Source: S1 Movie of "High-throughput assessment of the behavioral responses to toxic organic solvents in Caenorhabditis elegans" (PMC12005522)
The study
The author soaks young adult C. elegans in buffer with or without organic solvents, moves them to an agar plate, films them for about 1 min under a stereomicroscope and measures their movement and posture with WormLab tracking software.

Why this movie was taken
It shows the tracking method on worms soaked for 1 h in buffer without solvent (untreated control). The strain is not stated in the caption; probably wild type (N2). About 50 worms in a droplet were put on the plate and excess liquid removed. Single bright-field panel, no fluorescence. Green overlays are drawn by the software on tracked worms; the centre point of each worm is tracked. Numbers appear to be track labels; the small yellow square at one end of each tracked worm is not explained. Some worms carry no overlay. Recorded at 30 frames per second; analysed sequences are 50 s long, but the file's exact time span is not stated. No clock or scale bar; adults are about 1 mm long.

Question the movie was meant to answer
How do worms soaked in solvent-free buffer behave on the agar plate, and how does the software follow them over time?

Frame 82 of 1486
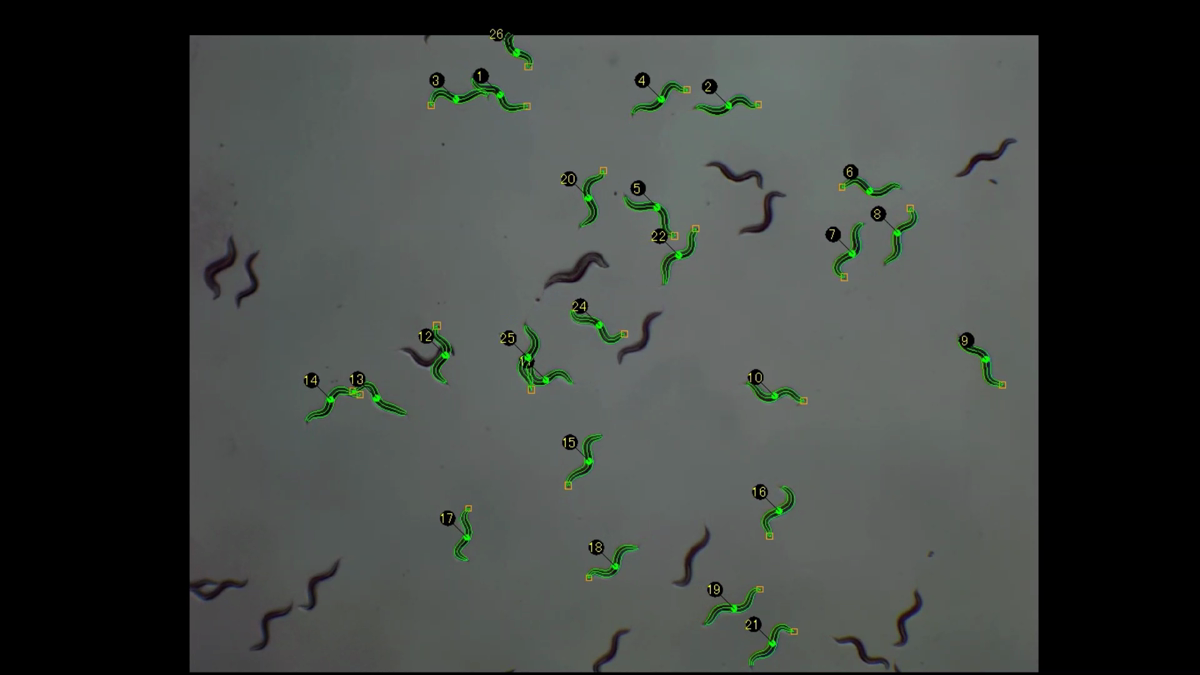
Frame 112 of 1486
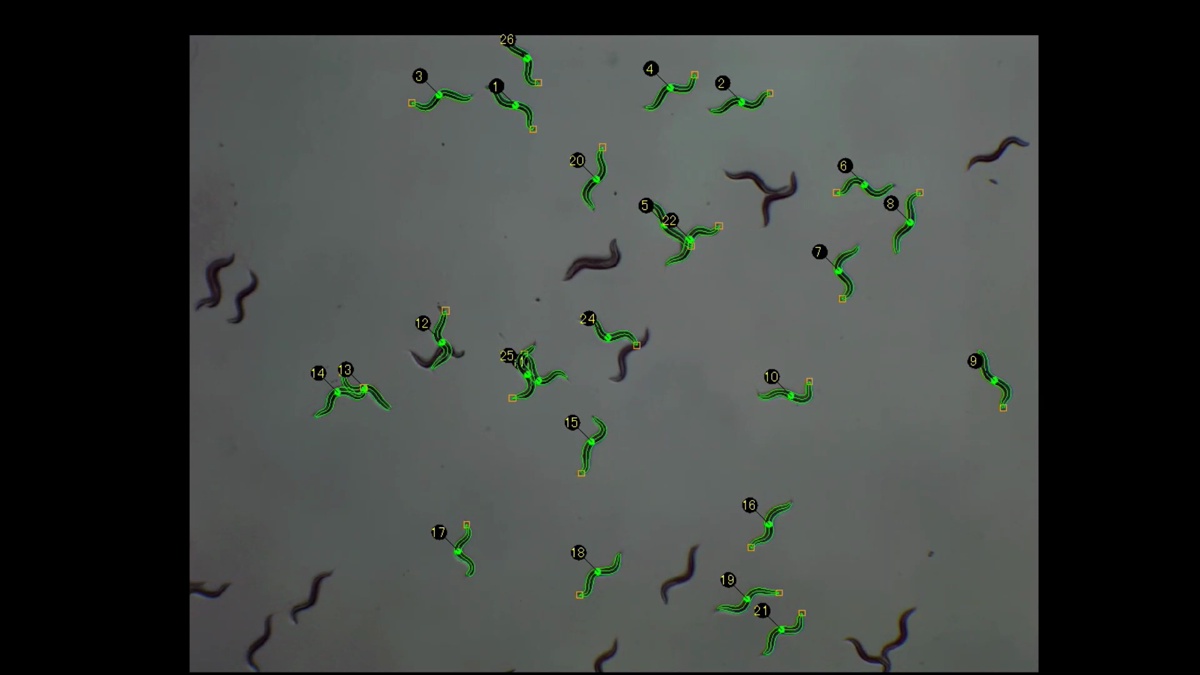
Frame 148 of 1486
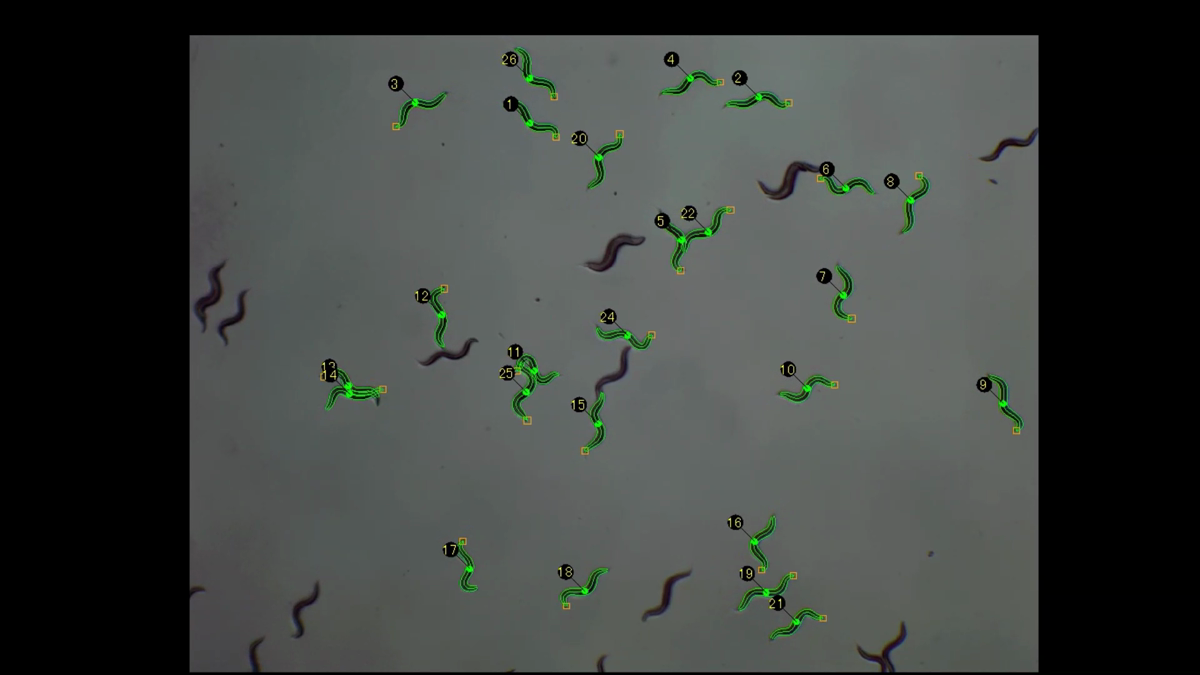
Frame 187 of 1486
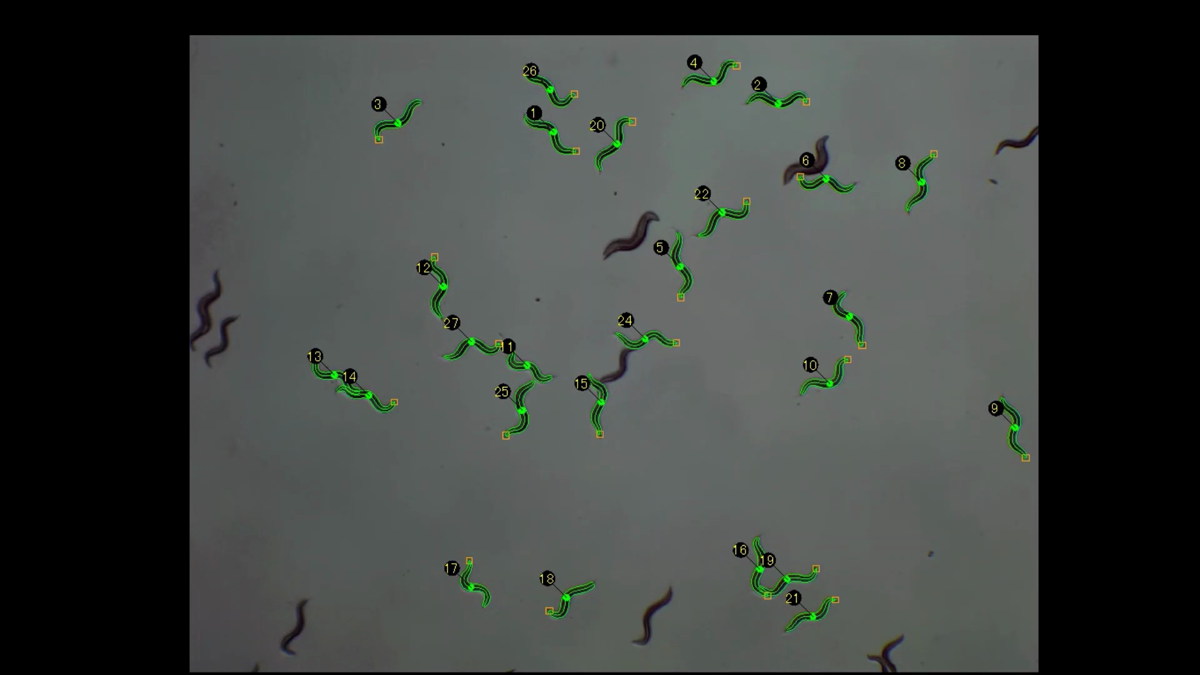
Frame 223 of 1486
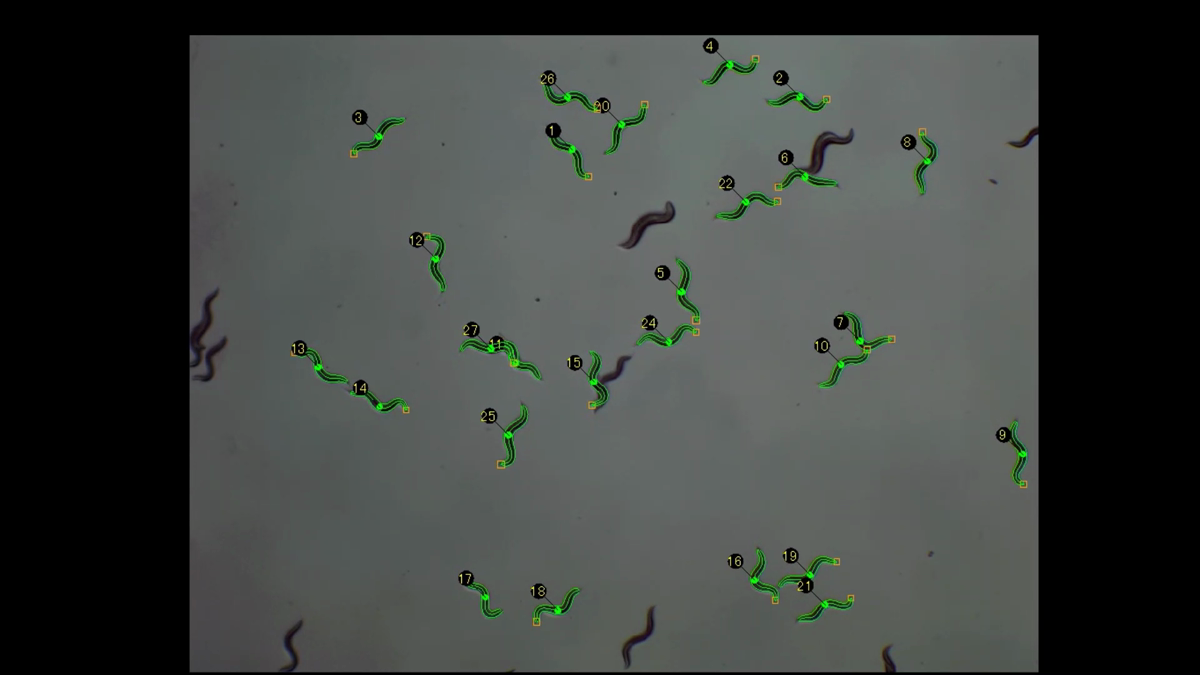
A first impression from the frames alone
Encounter geometry seems to decide the outcome: antiparallel worms slide past, while roughly parallel worms zip into one body with matching bends. Seen: two crossing worms form a Y at frames 112-128 and by frame 148 are one thick S that crawls on as a unit. The thick pair from the knot forks at its front (frames 298-343) and closes again by frame 382-391. By contrast, 13/14, 6/22, 11/27 and 3/11 meet nearly head-on and separate. Established: capillary forces in the surface film can hold worms together, and close neighbours can match gaits mechanically. Inference: two independent motor rhythms reach a common bend phase within about one undulation, and shared travel direction is the condition for binding. The notes treat binding and passing separately and do not propose this single rule. If it holds, controls would show passive, polarity-dependent sorting, and solvents that change gait could alter clumping indirectly.

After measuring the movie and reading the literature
Stuck worm pairs can bend out of step
On a damp plate, nine crossing encounters between worms ended within five seconds and the only clearly same-direction one lasted eleven, but two of the three pairs held longest were bent out of step for half or more of the time, so a rule that worms bind by heading the same way and matching bends is not supported.

Two tests the rule needs came out against it or could not be run. Of 10 scored contacts in the control movie, one entered nearly parallel, nine at 84-129 degrees and none antiparallel, so 'antiparallel worms slide past' is essentially untested; entry angle did not predict duration (rho -0.15, p 0.68). Bend phase itself was not measured; I scored only whether a pair looks zipped, forked or gapped.

Several things the reader saw are there. Two untracked worms meet at frame 91, form a Y, and read as one two-ended body for the last 16 of 31 samples, before other worms join. The pair from the knot moves as one object for about 10 s, zipped in 88% of samples, forks near 310-355, and closes by 391. Nine non-parallel contacts split within 0.8-4.7 s; one of these is a regrouping, and overlays blur some start and end times.

The rule goes further than the evidence. The Y pair entered at 66 degrees. The knot pair began in contact, so its entry is unseen. Worm 4 and a partner entered at 2 degrees and held for 11.1 s, the best case for shared direction, yet were zipped in only half of samples and parted in opposite directions. Worms 10 and 24 held for at least 150 frames as a chain link, zipped in 2%. Thus 2 of 3 long-held pairs were out of step for half or more of the time by this proxy, which is the refutation the reader named.

Other movies are mixed. Pooled, four antiparallel splits lasted 0.5-5.9 s and three low-angle ones 2.1-4.7 s, with two more low-angle pairs unfinished at 6.8 and 9.3 s. That leans towards the rule, but solvent changes gait and the events were not checked by eye; control segments alone show no trend.

The likeliest account, at 0.6, is a water film holding worms that touch, with departure set by relative motion. This is inferred: film, force and speed were neither measured nor varied. Droplet loading and blotting fit it, as do long-lived pairs of slow worms in S2 by eye.

The nearest paper opened, PMC6379388, already reports surface-tension attachment, co-moving pairs, and exits near 0 or pi in 43 collisions. My seven measurable non-parallel exits, 93-180 degrees, do not cluster that way. In the source paper, Introduction, Methods and Fig 1 say nothing on contacts; Results, other figures and supplements were not properly checked. What is left as new is two pairs that stuck without matching.

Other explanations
1) Finding's rule, polarity decides and phase locks: 0.15. FOR: the one parallel contact is the longest of 10; Y pair and knot pair zip; pooled S3-S5 counts lean that way. AGAINST: 2 of 3 long-held pairs unzipped half or more; Y pair entered at 66 deg; control segments show no trend. The antiparallel arm has 0 scored S1 cases. 2) Published nematic alignment, either polarity, 0.15: FOR outgoing angles 0 or pi in 43 collisions. AGAINST: seven measurable non-parallel S1 exits are 93, 105, 116, 131, 138, 165, 180 deg, only two near 180 and none near 0. 3) Active sensory following or aggregation, 0.05: approach at a distance and mutants untested. 4) Overlay or segmentation artefact as the main cause, 0.05: overlays swap at contact (frames 697-733) and bridge objects, but long pairs are plainly double in overlay-free crops.

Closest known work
PMC6379388 (Nat Commun 2019, C. elegans collectively forms dynamical networks), passages opened: surface tension attaches colliding worms, 43 pair collisions leave near 0 or pi whatever the entry angle, and one pair co-moves for at least 620 s. Same: binding, co-travel, collision alignment. Differs: plastic lid, dauers in part; bend phase not in passages read; nematic not polar. Left as new: only the out-of-step bound shape in 2 pairs. PMC7202895 (eLife 2020): searched, no matching passage, which is not a strong negative. PMC6522220 (eLife 2019): abstract only. Memory leads not read: Gray and Lissmann 1964; Gart, Vella and Jung 2011; Yuan, Raizen and Bau 2014 (id tried, not available).

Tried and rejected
First segmentation kept label discs, fixed in a check. First shape run stopped on an empty seed, rerun in a check. Traces 'Apost' (492 px, a single worm) and '20+A' (not verified) discarded. Entry angle as graded predictor: no correlation, underpowered. Phase matching as necessary for staying attached: against, 2 of 3 long-held pairs. The heading of 10 and 24 at contact was not measured; the yellow squares suggest both faced up, but their meaning is unexplained. Not run: bend-phase measurement, scoring of S2, a null for chance zipping, eye check of S4-S5 events.

